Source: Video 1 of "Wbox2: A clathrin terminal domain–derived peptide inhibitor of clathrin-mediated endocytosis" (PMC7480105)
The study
The authors work with cultured human retinal pigment epithelial cells and ask what the N-terminal domain of the clathrin heavy chain does in endocytosis. One tool is an adenovirus that makes cells overexpress a heavy chain fragment (TDD: the terminal domain plus the distal leg). Its expression is switched off by tetracycline (Tet-off system).

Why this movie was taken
It is the control for the TDD overexpression movie. ARPE/HPV cells stably expressing eGFP-CLCa (clathrin light chain a tagged with eGFP) were infected with the TDD and tTA (Tet-controlled transactivator) viruses but kept in 100 ng/ml Tet to suppress TDD expression. Single grey-scale panel: bright signal is eGFP-labelled clathrin. Live TIRF microscopy, 60x objective, penetration depth about 80 nm, so only clathrin at or very near the cell surface resting on the coverslip is seen. 1 frame per second for 7.5 min (450 frames); playback is accelerated 50-fold. No clock or scale bar is visible in the first and last frames.

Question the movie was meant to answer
How do clathrin-labelled structures at the cell surface behave over time (number, brightness, duration, movement) when the fragment is not expressed?

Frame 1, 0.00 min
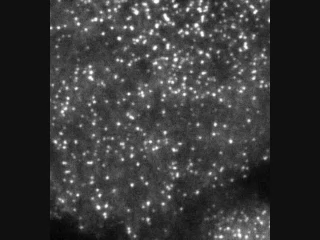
Retinal pigment epithelial cells take up receptors through clathrin-coated pits, and the eGFP-tagged light chain reports where clathrin has assembled on the membrane against the coverslip. Each triskelion has three heavy chains with bound light chains. In other work, AP2 adaptors gather cargo and recruit triskelia, the coat grows and curves over tens of seconds, dynamin cuts the neck, and Hsc70 with auxilin strips the coat for reuse. The heavy chain's terminal domain binds adaptors and accessory proteins, so excess TDD fragment could compete for those partners. Here tetracycline should keep TDD off, giving the baseline for pit initiation, growth and turnover in virus-infected cells.

At the start, the large cell carries hundreds of discrete clathrin spots, and a neighbour across a dark gap has its own, so coat assembly is active at the adherent surface. Spot brightness varies widely, as expected if pits are at different stages, though height above the coverslip also affects it. Some spots lie in short rows or tight groups, which may be neighbouring pits or larger, longer-lived clathrin patches. The haze between them is probably unassembled clathrin plus some background. One frame cannot separate growing, stalled and departing coats; that needs their lifetimes.

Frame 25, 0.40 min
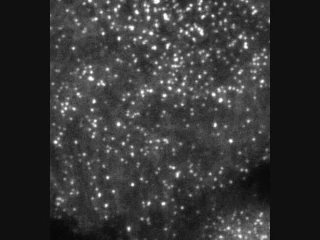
Coats are assembling and disappearing across the adherent membrane within 24 s, while the overall density stays similar, so gain and loss look roughly balanced. In the upper left of the large cell, a coat forms where none was visible at first: it is a discrete spot by about 0.20 min and brighter by 0.40 min, as expected if triskelia keep joining the lattice. Elsewhere, a bright spot in the cell's middle is gone within about 8 s, and a nearby tight pair fades more gradually.

Most spots brighten or fade in place rather than travelling, consistent with coats held at their membrane sites by adaptors and cargo. Some bright spots and clusters persist throughout; these could be maturing pits, longer-lived patches or repeated pits at a favoured site. A loss could mean scission followed by uncoating or departure from the thin TIRF layer, or an abortive coat falling apart; clathrin alone cannot distinguish them. So far, the control shows active turnover.

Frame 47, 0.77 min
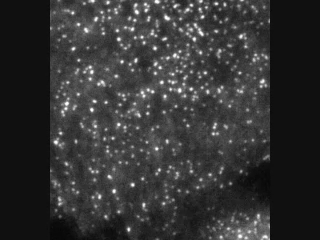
Individual coats are now following different time courses, so turnover is asynchronous even between neighbours. In the right-central part of the large cell, one bright coat dims steadily from about 0.52 min until only a faint spot remains, while another nearby stays bright until about 0.52 min and then fades over roughly 15 s. Between them, two barely visible spots brighten side by side over about 15 s, consistent with triskelia adding to two separate lattices. A slow fade fits gradual disassembly or a coat moving deeper into the evanescent field, and clathrin alone cannot separate these.

A short row of spots near the cell's middle thins out within seconds, while several bright spots elsewhere and an elongated group nearer the top persist, probably as longer-lived patches or tightly packed pits. Two small areas of the upper cell lose background haze, perhaps where the membrane lifts slightly off the coverslip. Overall coat density is still similar, so initiation continues to offset loss.

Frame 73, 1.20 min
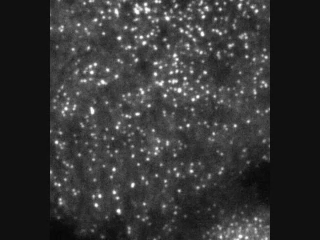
Neighbouring coats keep assembling and disappearing on independent schedules, even when they lie side by side. In the left-central part of the large cell, the upper of two adjacent coats brightens until about 1.0 min, dims by 1.14 min and is almost gone at 1.20 min, while its partner brightens and becomes elongated. Loss over about 9 s fits scission with uncoating or movement out of the evanescent field. The partner's elongation more likely reflects a second pit forming too close to resolve, or a patch extending sideways, than one round pit growing.

Above and to the right of this pair, a coat that was only faint at 0.77 min roughly doubles in brightness in place by 1.20 min, as expected while triskelia are recruited. Coats in a short row near the cell's middle drop out one after another, so close spacing does not synchronise their turnover. Overall density in the large cell changes little, suggesting that enough clathrin and adaptors remain available for new initiation.

The neighbouring cell behaves differently: its bright contact area has shrunk by about a quarter since the start as its margin draws back from the gap. The large cell keeps its signal, so bleaching is unlikely; retraction or lifting of that margin probably removes coats from view.

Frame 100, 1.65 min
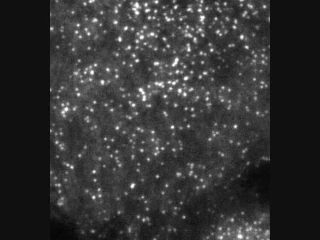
Clathrin is building up at clustered sites while nearby coats are lost. Left of the cell's middle, a pair of coats becomes a short chain by about 1.44 min and stays bright to 1.65 min. Farther right and slightly higher, separate coats brighten into a rod-like group from about 1.50 min. These chains more likely contain several pits at favoured sites, perhaps where adaptors concentrate, than single enlarged pits, though laterally extending patches could look the same.

The elongated coat in the left-central region loses much of its signal within about 4 s after 1.20 min, but a compact remnant persists and later dims. Such partial loss favours the earlier idea of two unresolved pits, one disappearing first, although partial disassembly of a patch is possible. Several bright coats toward the cell's lower edge also fade or vanish, while one beside them persists throughout. In this control, neighbouring sites still turn over independently, and new assembly roughly balances loss.

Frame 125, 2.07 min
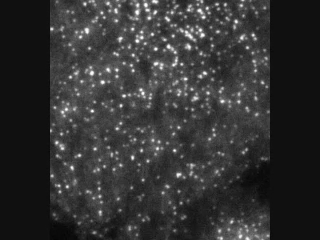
Clustered sites are breaking up coat by coat while others fill in. The rod-like group stays bright until about 2.00 min, then thins within about 4 s into a curved line of separate spots, joined at its upper end by a coat that had brightened by 1.94 min. This supports the earlier reading of several crowded pits rather than one enlarged pit. The chain left of the cell's middle holds until about 1.87 min and then shrinks to a few weaker coats.

Between these groups, a horizontal row resolves into evenly spaced coats, then mostly disappears between 1.94 and 2.07 min. An elongated area just below it loses haze over the same period, so local membrane lifting out of the thin TIRF layer could contribute, alongside scission and uncoating. Nearer the top, a diagonal row of coats brightens from about 1.87 min, probably as triskelia join several neighbouring lattices. Coat density across the cell remains similar, so the control still balances local losses with assembly elsewhere.

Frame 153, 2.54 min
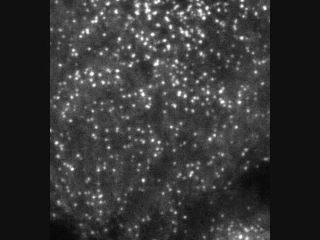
Neighbouring coats continue to grow and vanish on separate schedules, and crowded sites are renewed piecemeal. In the right-central part of the large cell, one coat of a bright pair weakens first, from about 2.22 min, while its partner stays distinct longer, leaving one dimmer spot by 2.54 min. The curved line left from the rod-like group is also pared down: its upper part goes by about 2.2-2.3 min, and one of the two coats at its lower end dims sharply near 2.40 min and is partly restored by 2.54 min, while the other stays bright throughout. Both sequences again favour separate pits within one cluster.

Just below, a coat that was faint at 2.07 min brightens by about 2.22 min and is still bright at 2.54 min, consistent with triskelia filling a lattice that has not yet left or disassembled. Coats also brighten at the right-hand cluster and at the lower end of the chain near the cell's middle, while the chain's upper coats persist. Lower in the cell, several bright coats fade or disappear. New assembly still roughly offsets these losses in the large cell.

The neighbour's margin keeps withdrawing, and about half of its initial bright contact area is now gone, so the two cells' adhesion to the coverslip changes independently.

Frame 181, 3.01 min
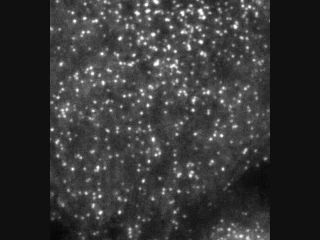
Crowded sites are being lost and refilled within half a minute, while a few coats hold their signal throughout. In the right-central part of the large cell, a bright pair dims by about 2.69 min. From about 2.77 min an arch of smaller, separate coats occupies the same area, which looks more like new or regrowing pits at a favoured site than one patch changing shape. The right-hand cluster narrows to one compact bright coat over the same period, again losing neighbours one by one.

Just above the cell's middle, several adjacent coats brighten from about 2.77 min into a tight chain by 3.01 min, probably as triskelia join separate lattices. The very bright coat beside them stays bright in place throughout, so it is either a slow-maturing pit, a longer-lived patch or unresolved pits replacing one another. Farther left, a short row of coats also fills in from about 2.77 min. Overall density remains similar, as the control's balanced turnover continues.

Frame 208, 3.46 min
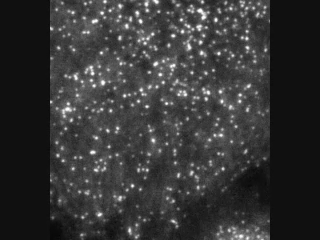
Neighbouring coats still follow different time courses, with steady and rapidly changing ones side by side. In the left-central part of the large cell, an already bright coat gains about a fifth more signal by 3.24 min and holds it to 3.46 min. A spot beside it roughly doubles from about 3.1 min, stays bright until 3.31 min, drops within about 5 s, and is recovering by 3.41-3.46 min. So short a gap fits a second pit starting at nearly the same place, although a partial loss of one lattice followed by regrowth is possible; clathrin alone cannot say which.

The short row that filled in from 2.77 min thins by 3.16 min, but its left-hand coat stays bright until about 3.31 min, again favouring separate pits. The very bright coat to its right barely changes, so it still behaves as a long-lived site. Near the left edge, a cluster fills into a compact bright group by 3.24 min and persists, probably through clathrin joining several lattices, while a bright coat above it holds steady and then fades within about 6-8 s, as expected for scission and uncoating. Assembly and loss remain roughly balanced.

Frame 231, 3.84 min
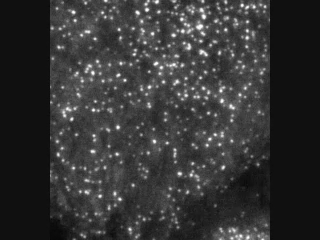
Clathrin is being lost from some of the brightest sites while assembly continues beside them. Left of the large cell's middle, a very bright coat holds its signal until about 3.64 min, dims by about a fifth over the next 10 s and then drops within about 2 s to roughly half its peak, leaving a weaker spot at 3.84 min. The late, steep step fits scission and uncoating, and the remnant suggests that more than one pit shared the site, although movement within the TIRF layer could look similar. A short distance to its right, a faint coat brightens steadily in place to 3.84 min, as expected while triskelia join its lattice.

In the right-central part, a compact group stays bright until about 3.71 min, then breaks into weaker separate spots, again favouring several pits over one patch. Lower in the cell, near its midline, a bright coat dims around 3.64 min and a spot slightly displaced from it brightens by 3.84 min. This suggests a second pit replacing the first, so apparent persistence can hide local renewal. Overall density remains similar.

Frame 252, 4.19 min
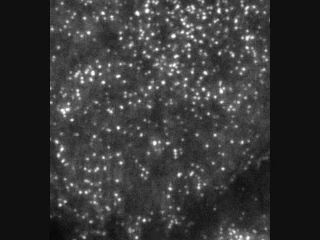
Clathrin is renewing crowded sites in the upper and middle parts of the large cell. A horizontal row of coats there fills in to a bright cluster by about 4.01-4.08 min, then breaks into weaker, separate spots by 4.19 min, so several lattices probably grew side by side and were lost piecemeal. Above and to the right, a compact elongated group falls to faint spots within about 10 s, which fits scission and uncoating of several pits or breakup of a small patch.

Near the cell's middle, two adjacent coats both start to dim at about 4.04 min, but the upper one disappears within a second or two near 4.13 min while the lower loses about a third and remains visible. Their different endings again argue for separate fates rather than one patch of membrane lifting. Below them, a long-lived bright coat keeps its signal and gains a small neighbour, and the left-edge cluster brightens too.

In the gap at the lower right, the darkest strip, which had looked like bare coverslip, goes on filling with faint haze and by 4.19 min nearly matches the dim margin around it. A thin cell edge is probably spreading there, though its owner cannot be told. Density in the large cell holds, so initiation still offsets loss.

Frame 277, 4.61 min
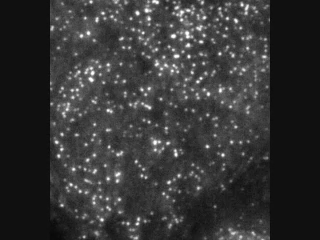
Clathrin is leaving one crowded site and filling another, so the cell redistributes coat assembly without much change in overall density. The left-edge cluster stays bright until about 4.26 min, then resolves into weaker, separate spots by 4.33-4.41 min, which suggests several pits there rather than one durable patch. Just above the cell's middle, a few faint coats brighten and gain neighbours from about 4.41 min. They form a tight chain by 4.48 min that persists to 4.61 min, probably through triskelia joining several lattices at a favoured site.

Single coats differ just as much. One below the upper-left cluster holds its signal to about 4.41 min and then loses between a third and a half of it within about 4 s, leaving a dimmer spot, as if one of two unresolved pits had left. A lone coat farther down instead dims gradually from about 4.33 min before it disappears. Toward the lower left, a second coat brightens beside a persistent one by 4.48 min. The long-lived bright coat at the cell's middle also keeps its signal while small neighbours grow around it, so nearby initiation need not displace an existing coat.

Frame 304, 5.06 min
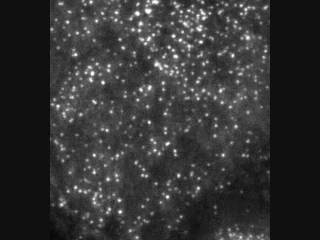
The cell finally clears one of its most persistent coats, so even long-lived sites turn over in this control. The bright coat at the cell's middle holds its signal to about 4.76 min, then dims over roughly 10-15 s to weak spots, while the coat a short distance to its right stays bright. That makes a permanent patch less likely, although a slow-maturing pit and successive unresolved pits both remain possible.

The tight chain just above loses its brightest end within about 4 s of 4.61 min. Its other coats persist as separate spots before mostly disappearing by 5.06 min, again suggesting several pits. To its left, a close pair fades together between 4.76 and 4.91 min.

Assembly continues nearby: above the chain, two coats brighten from about 4.76 min and persist, and farther up a compact group fills in by 4.84 min, probably by adding triskelia. A faint coat beside the upper-left cluster also brightens in place. Initiation therefore still broadly offsets loss.

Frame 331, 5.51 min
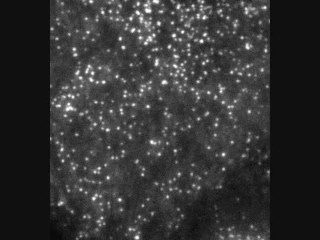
Clathrin is refilling sites that emptied earlier, so the cell appears to reuse favoured regions of membrane rather than keep permanent coats there. The left-edge cluster, which had broken into weaker spots by 4.41 min, regains a compact bright group between about 5.28 and 5.51 min, probably through new pits close together.

Above the cell's middle, a single coat brightens in place from about 5.21 min and broadens by 5.36-5.51 min, which suggests a growing lattice plus an unresolved neighbour. Just left of it, the two parts of a bright pair fade in turn, the left by 5.21 min and the right by about 5.45 min. A diagonal chain higher up loses its middle coats by about 5.28 min, but its upper-left end persists.

Toward the upper right, one coat disappears between 5.28 and 5.45 min as another group brightens nearby. These opposite changes in neighbouring sites argue against one shared membrane movement, and overall coat density remains broadly similar.

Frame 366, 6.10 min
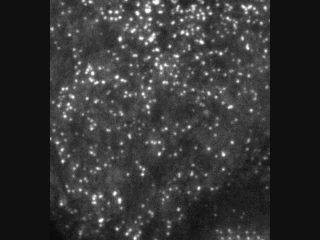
The left-edge site empties again, so its repeated cycles fit a favoured region that keeps starting new pits. Its bright core holds to about 5.61 min, then gives way to separate, weaker coats by 5.81 min.

Near the cell's middle, the bright coat in a short row loses its close right-hand partner first and stays bright to about 5.90 min. It then drops within about 6 s to the level of its small neighbours, which keep their signal, so four similar spots remain. This partial, selective loss fits one pit leaving a shared site better than the whole patch of membrane lifting, though one pit moving deeper would look the same.

Higher up, the broad coat acquires a distinct neighbour by 5.61-5.71 min, supporting the idea of crowded pits; the neighbour weakens by 6.10 min. A compact group above them also brightens by 5.81-5.90 min before weakening. Toward the lower left, several coats brighten from about 5.90 min, probably by adding triskelia. Overall density in the large cell remains similar, with no sign that initiation is running down, although the neighbouring cell has by now lost about four-fifths of its initial bright contact area.

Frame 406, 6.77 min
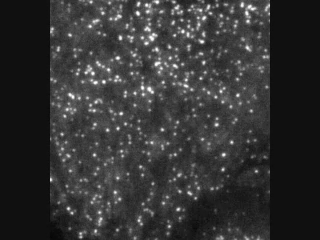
Clathrin is building up at one site just above the large cell's middle while adjacent sites empty. A coat there is bright by about 6.43 min, and by 6.77 min it has close neighbours, probably because triskelia are joining several lattices. A slanting row of small coats leads into this site from the left at 6.43-6.65 min and has mostly faded by 6.77 min. A short vertical pair below holds until about 6.43 min, then vanishes by 6.55 min. These staggered changes again favour individual pits over one shared membrane movement. Lower down, the short horizontal row dims by 6.43 min, but weak spots persist there.

Along the dark gap at the lower right, a hazy strip of membrane builds up from about 6.1 min. It is distinct by about 6.43 min, already with a clathrin spot at its margin, and takes on a rounded outline by 6.65 min. A thin cell edge probably spread or settled onto the coverslip, so the spot may at first be a coat brought into view rather than newly assembled. Elsewhere in the large cell, turnover remains broadly balanced.

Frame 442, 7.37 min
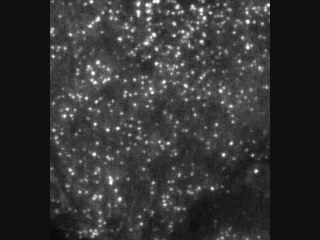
The cell is still starting, filling and losing coats near the end of the movie, so this control shows no obvious rundown of clathrin turnover. The bright site just above the cell's middle stays strong to about 6.87 min, then thins to separate spots by 7.17 min, while a slanting row of small coats fills in to its left and weakens again by 7.37 min. To the upper left, a single bright coat fades over about 12 s, but its neighbours persist and others join them in a ring. This probably marks a favoured region where several pits form independently. Lower down, an elongated group brightens from about 7.17-7.27 min, probably as triskelia join adjoining lattices.

At the lower-right gap, the clathrin spot gains about half again as much signal between 6.77 and 7.37 min. The strip of membrane around it keeps much the same haze until about 7.27 min, then loses its rounded outline and narrows to a band beside the spot. Because the spot brightens without a matching rise in the haze, real coat growth there is likelier than membrane simply settling, although very local movement toward the coverslip remains possible.

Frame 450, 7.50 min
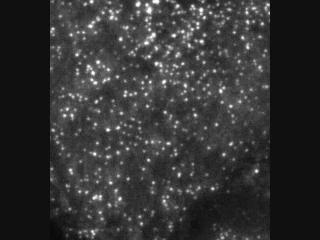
The cell ends the movie still turning coats over one by one, with gains and losses visible even in these last 8 s. Just above its middle, the upper coat of a bright close pair is lost by about 7.45 min and the lower one is nearly gone by 7.50 min, a staggered loss that fits separate pits. The elongated group toward the lower left shrinks to one compact spot, again suggesting several crowded pits. Above the upper-left ring, a faint coat jumps to full brightness within about 2 s near 7.43 min and then stays level. That is faster than the gradual growth seen elsewhere, so a coated structure moving into the evanescent field is likelier than triskelia adding one by one. The ring itself barely changes.

At the lower-right gap, the clathrin spot stays bright beside a narrow hazy band that changes little.

Over 7.5 min, the large cell maintains many mostly stationary coats with varied lifetimes, favoured sites and broadly balanced turnover, while its neighbour loses nearly all of its bright contact area. The large cell's behaviour is the baseline for judging TDD; clathrin alone does not show how many losses were productive uptake.

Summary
Retinal pigment epithelial cells assemble clathrin triskelia into coats at the adherent membrane. In other work, adaptors start the pit, dynamin cuts it free, and Hsc70 with auxilin recycles the coat. Here eGFP-CLCa shows only the clathrin stage. From 0.00 min the large cell carries hundreds of coats, more crowded in its upper part. Coats brighten over about 10-20 s, probably as triskelia join, and disappear steeply (2-8 s) or fade more slowly, mostly in place. Neighbours keep independent schedules: losses at adjacent sites coincide no more often than chance.

Crowded sites empty piecemeal: the rod-like group of 1.50-2.00 min breaks into separate spots by 2.07 min, which favours several pits over one patch. The left-edge site breaks up at 4.26-4.41 min, refills by 5.51 min and loosens again by 5.81 min. A persistent coat near the middle dims after 4.76 min. Assembly continues to 7.50 min without obvious rundown in the large cell. The neighbouring cell instead loses its bright contact area steadily from the start, about half by 2.54 min and nearly all by 7.50 min, while faint membrane haze fills the bare part of the gap from about 3.3 min.

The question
The movie answers most of this for the large cell. With TDD suppressed, it keeps a nearly constant number of detectable coats (about 370-410 in the measured field) of widely varying brightness, with about 4-5 appearances and as many losses per second. Tracked signals last a median of roughly 30-40 s, depending on the brightness cut-off; about a quarter last over a minute, and a dozen or so sites stay occupied throughout. Nearby pits can merge or split these tracks, so they are estimates. In other cell types isolated pits average about 62-64 s, with uncoating in 6-10 s [PMC2731173]. Coats stay in place, and apparent extension or displacement often resolves into neighbouring pits (2.07, 3.84 min). Clathrin signal alone cannot separate scission from abortive disassembly or movement out of the TIRF layer. In the companion movie with TDD expressed, coats are denser and their pattern changes more slowly (correlation after 1 min about 0.74, against 0.56 here), so this control shows the faster turnover; that compares one movie with one movie.

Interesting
1. Some membrane regions host repeated coats, notably the left-edge site and the left side of the upper-left ring. Sites empty for more than 15 s are reoccupied about 1.7 times as often as when positions are shuffled locally, although flicker of faint coats may add to this. Sequential pits at one spot are known at adherent surfaces of other cells [PMC2731173]. I am fairly confident of the reuse, less of the cause; adaptors, lipids or adhesions might favour initiation. Imaging AP2 and an adhesion marker together would test it.

2. The neighbouring cell at the lower right draws back from the first minute, and its visible coats fall from about 34 to 12, while the large cell's signal stays constant, which rules against bleaching. Retraction or lifting seems likelier than a stop in coat assembly. I am confident of the loss, not its cause. A membrane dye with alternating TIRF and widefield imaging would tell them apart.

3. The spot in the lower-right gap gains about half again as much clathrin between 6.77 and 7.37 min, while the haze around it does not rise and narrows to a band. This may be a coat growing at a moving edge. My confidence is moderate to low, because very local height could change. Two-angle TIRF with AP2 and dynamin markers would test it.

